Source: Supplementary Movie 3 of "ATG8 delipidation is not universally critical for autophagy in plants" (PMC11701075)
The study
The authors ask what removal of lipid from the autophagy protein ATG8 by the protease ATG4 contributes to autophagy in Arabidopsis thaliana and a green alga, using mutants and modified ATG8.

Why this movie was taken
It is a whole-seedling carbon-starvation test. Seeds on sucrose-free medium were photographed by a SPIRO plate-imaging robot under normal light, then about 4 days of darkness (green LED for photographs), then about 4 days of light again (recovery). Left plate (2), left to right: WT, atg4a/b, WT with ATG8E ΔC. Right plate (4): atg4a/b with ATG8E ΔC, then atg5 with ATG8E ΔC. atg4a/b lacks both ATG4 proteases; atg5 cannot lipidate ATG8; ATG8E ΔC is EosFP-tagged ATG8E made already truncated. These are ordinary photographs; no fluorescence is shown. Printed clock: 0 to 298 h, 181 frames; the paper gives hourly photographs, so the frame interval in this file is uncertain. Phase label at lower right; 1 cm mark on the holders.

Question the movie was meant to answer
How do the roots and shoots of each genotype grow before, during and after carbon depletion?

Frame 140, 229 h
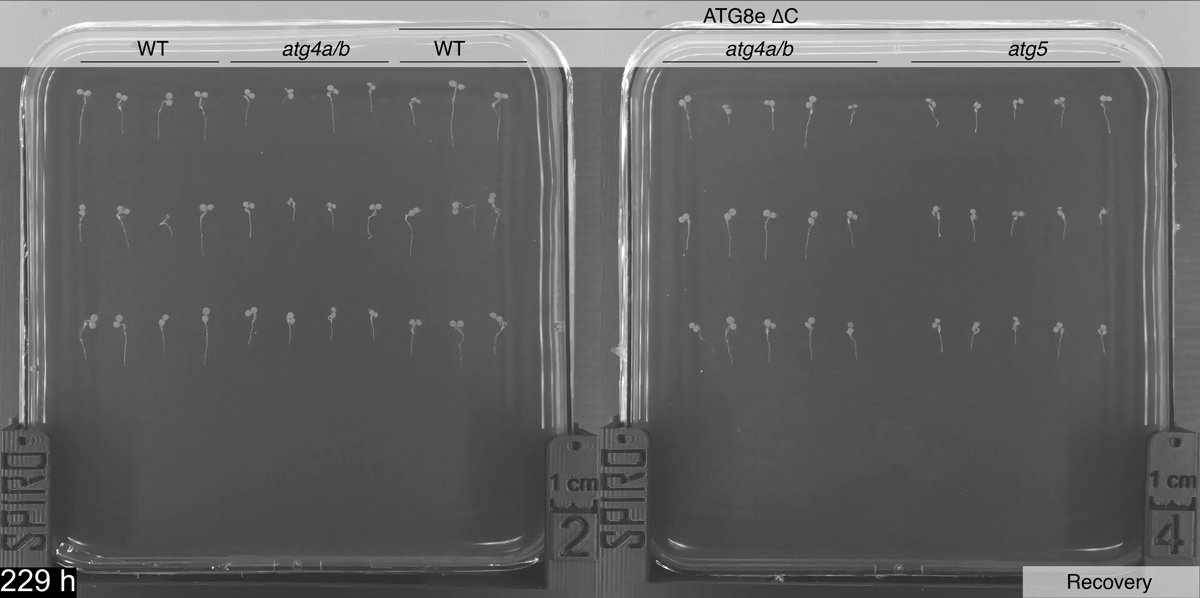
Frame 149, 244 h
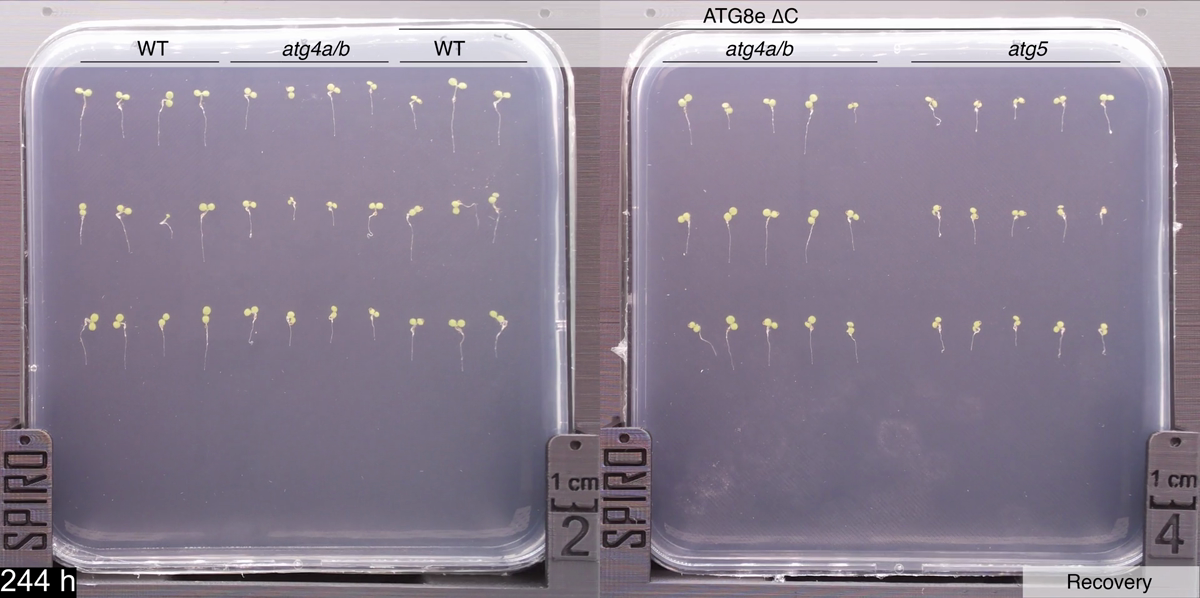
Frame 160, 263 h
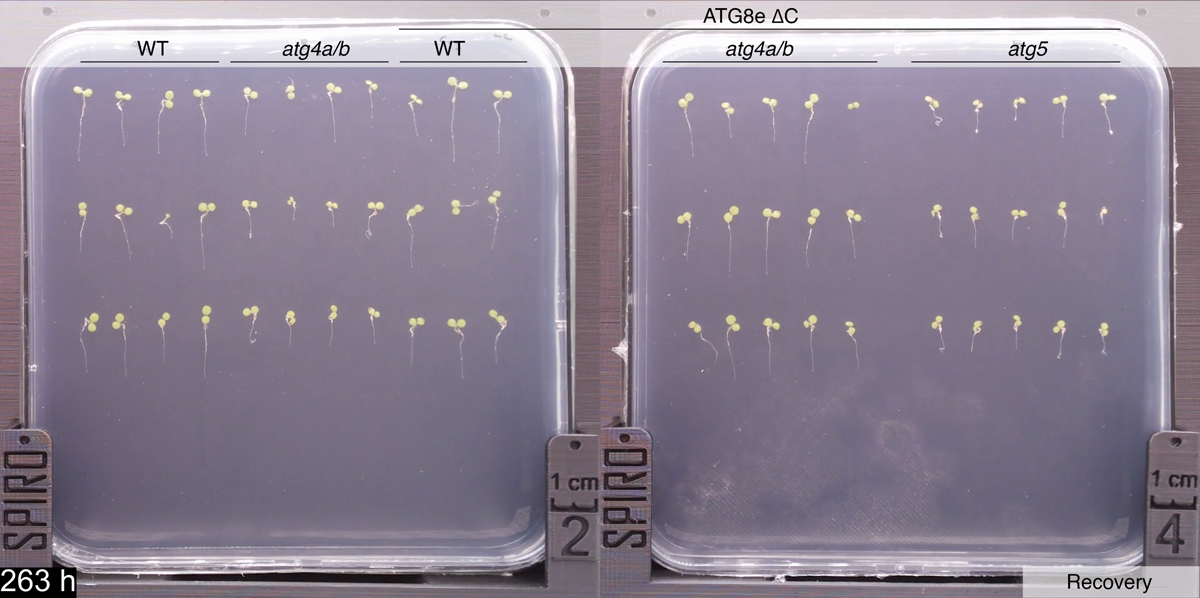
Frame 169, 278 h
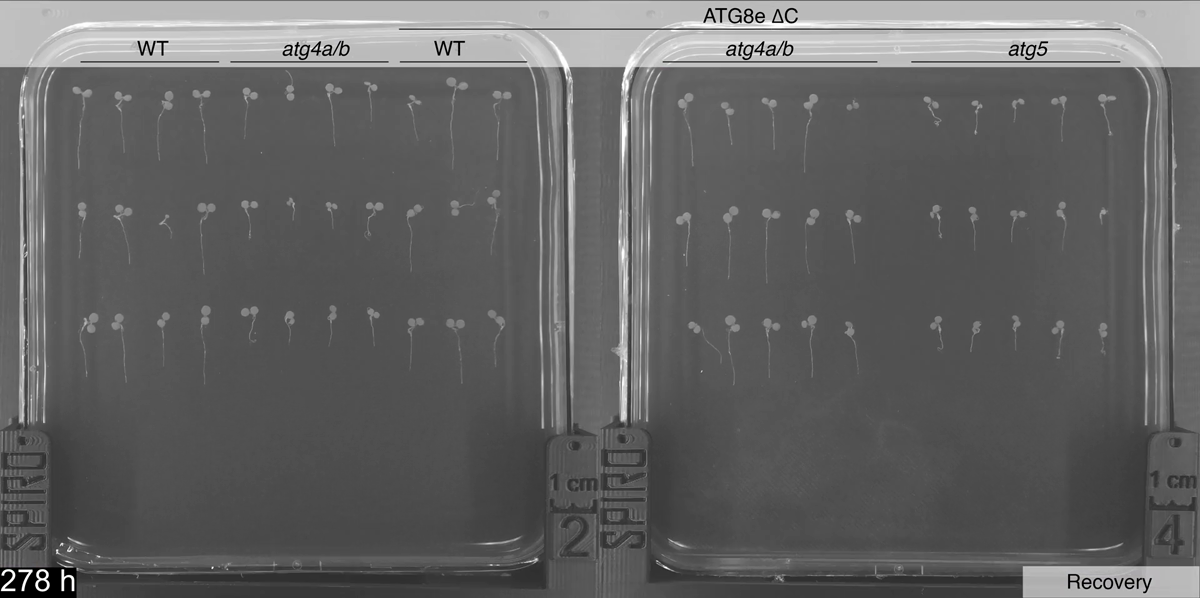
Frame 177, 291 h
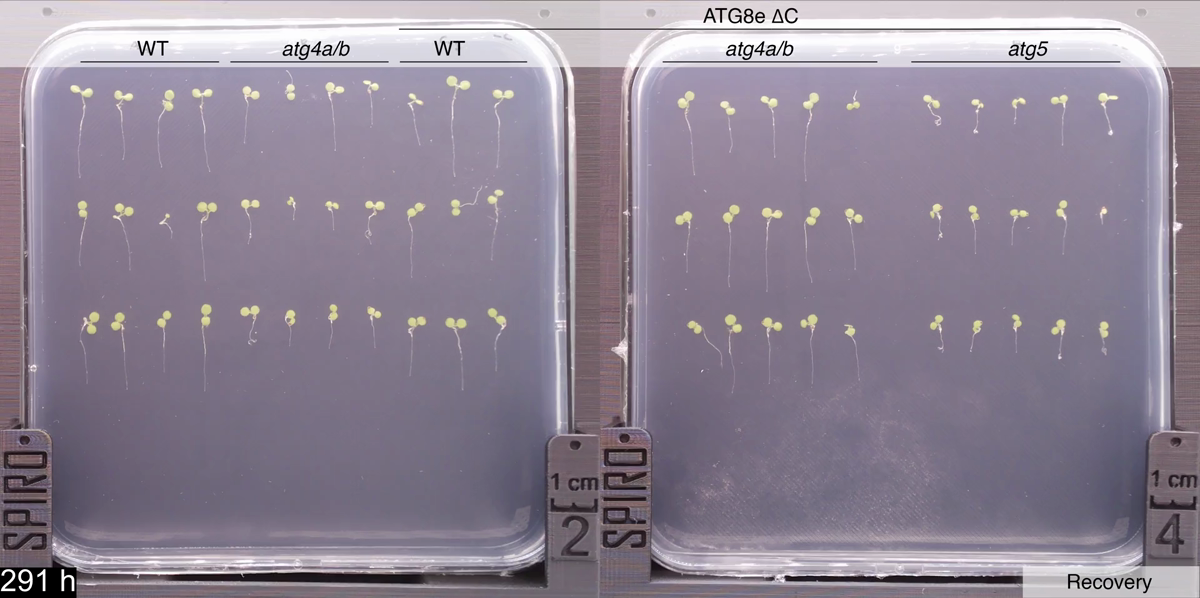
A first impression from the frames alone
Stalled autophagy-deficient roots still make tissue but coil near the tip instead of advancing down. During recovery, some mutant roots bend aside, hook and loop. The middle-row atg4a/b root forms a clear loop by about 244 h with almost no net downward gain, while straight growth resumes in both WT groups and in atg4a/b with ATG8E ΔC. Some meristems are therefore alive and elongating, but growth direction or traction is disturbed, so tip displacement underestimates recovery. Gravity sensing normally needs columella amyloplasts, and long starvation can be expected to deplete their starch. Guesses: delayed rebuilding of amyloplasts, one-sided death of tip or root-cap cells, altered auxin flow, or failure to penetrate the agar. The background does not mention a coiling phenotype.

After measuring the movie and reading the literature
Some starved autophagy-mutant roots fold behind stalled tips
When light returned after four dark days, 9 of 26 scorable autophagy-deficient seedlings, and none of 34 others, ended in a hook, loop or knot; in the clearest one the tip stayed in place for about 58 hours while new root folded up behind it.

The cause is not testable here: photographs at 0.21 mm per pixel show neither contact with the agar nor cells, and my one test for compression, movement of the older root, did not support it. What can be said is about shape, counts and timing.

After four days of darkness, 11 of 12 WT roots and the rescued line (atg4a/b with ATG8E ΔC) resume straight downward growth, about 4-10 mm. Of 26 scorable autophagy-deficient seedlings, 9 end in a clear hook, loop or knot, against 0 of 34 competent ones (p = 0.0002 on all 63; scoring partly blind). Most of the weight is atg5 ΔC, 7 of 15 against 0 of 14 on the same plate. atg4a/b alone, 2 of 11 against 0 of 20 on its plate, is suggestive only. Many deficient roots grow straight, and three stall without folding.

One atg4a/b root shows how a loop forms. From frame 132 a kink appears behind the tip; its apex moves sideways while the tip stays put, then becomes a hook, an S and a loop. For about 58 h the lowest point moves under one pixel while about 2.5 mm of root is added. A wandering tip would travel around the curve; this one does not. The simplest reading is folding behind a stalled tip. It later escapes downward, as does one atg5 root, so two of nine show gravity response is not lastingly lost.

This does not extend evenly to all nine. The lower end is fixed to about a pixel in four and creeps 0.4-0.7 mm in five. Skeleton length rises clearly in two; area rises in all nine, but swelling or hairs could do that. Tip-led curling, a replacement root, or hair tufts in compact knots remain open.

Stunted nitrogen-starved mutants in Supplementary Movie 2 show no such loops by eye, so stunting alone seems insufficient.

The paper plots weak recovery (Fig. 4C) and pictures curled mutant root ends in Fig. 4A without comment. The legend says these roots 'do not restart growth', yet 16 of 26 advanced at least 1 mm. I did not open Supplementary Fig. 7 as a picture.

The nearest paper I opened, PMC9245187, finds abnormal root-cap shedding in atg5, a possible but untested route to a stuck tip. I found no report of folding roots during recovery from darkness. Close imaging of recovering tips, with soft agar or freed tips, would decide.

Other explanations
1. Disturbed gravity sensing or starch, coiling led by the tip (about 18%). For: plausible after starvation; 7/9 clear cases had not escaped by the end. Against: fixed lower end and moving kink in the loop root, downward escape in 2/9, straight growth of many mutants. No starch data.
2. Arrested or dead tip with a replacement root from behind (about 12%). For: bottom-row atg4a/b shows a faint second end below the hook; beaded tips give thin new growth near frames 173-175. Against: one continuous curve in the loop root.
3. Hair tufts, swelling, water film or root lifted off the agar (about 10% for the loops, perhaps 40% for the compact knots). For: area rises without clear skeleton gain in 7/9. Against for the loops: root-width filament continuous over 49 frames in white and green light.
4. Plate or position effect (low). Both plates carry competent roots without loops; seed batch and position are not excluded, and several escapes near frames 168-175 could share a disturbance.
5. Slow growth alone: not sufficient; slow nitrogen-starved mutants did not loop by eye, and several slow mutants here are straight.

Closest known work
PMC9245187 (opened, passages), nearest: atg5-1 root cap cells shed individually instead of as a layer, rescued by ATG5-GFP. Same gene and organ; no starvation, recovery or folding in the passages read. Left as new: terminal folding during recovery from darkness, absent in the rescued line.
PMC13436564 (opened, passages): root cap cuticle mutants penetrate agar less well and shed cap cells abnormally; no autophagy, no looping in the passages.
PMC8999498 (opened, passages): atg seedlings under sucrose and starvation; no coiling in the passages.
PMC5066484 (abstract opening only): poplar roots bend under axial force as Euler buckling predicts.
PMC7288464 (abstract opening only): nutrient-dependent root coiling through auxin transport.
PMC4753853 (abstract opening only): root hairs anchor maize roots.

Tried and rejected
Fixed-threshold tracking lost faint WT roots; replaced by a ridge filter. Against my reading: shaft movement 0.1-0.5 px, not supportive of compression; lower end crept 2.0-3.4 px in 5/9 clear cases; skeleton gain under 7 px in 7/9; atg4a/b alone 2/11 versus 0/20, p about 0.12; three deficient roots stalled without folding and many grew straight. Rejected: that all deficient roots fail or coil; that 'about three' atg4a/b coil (two clear, one borderline). Searches for autophagy with root coiling, bending or gravitropism found no report.

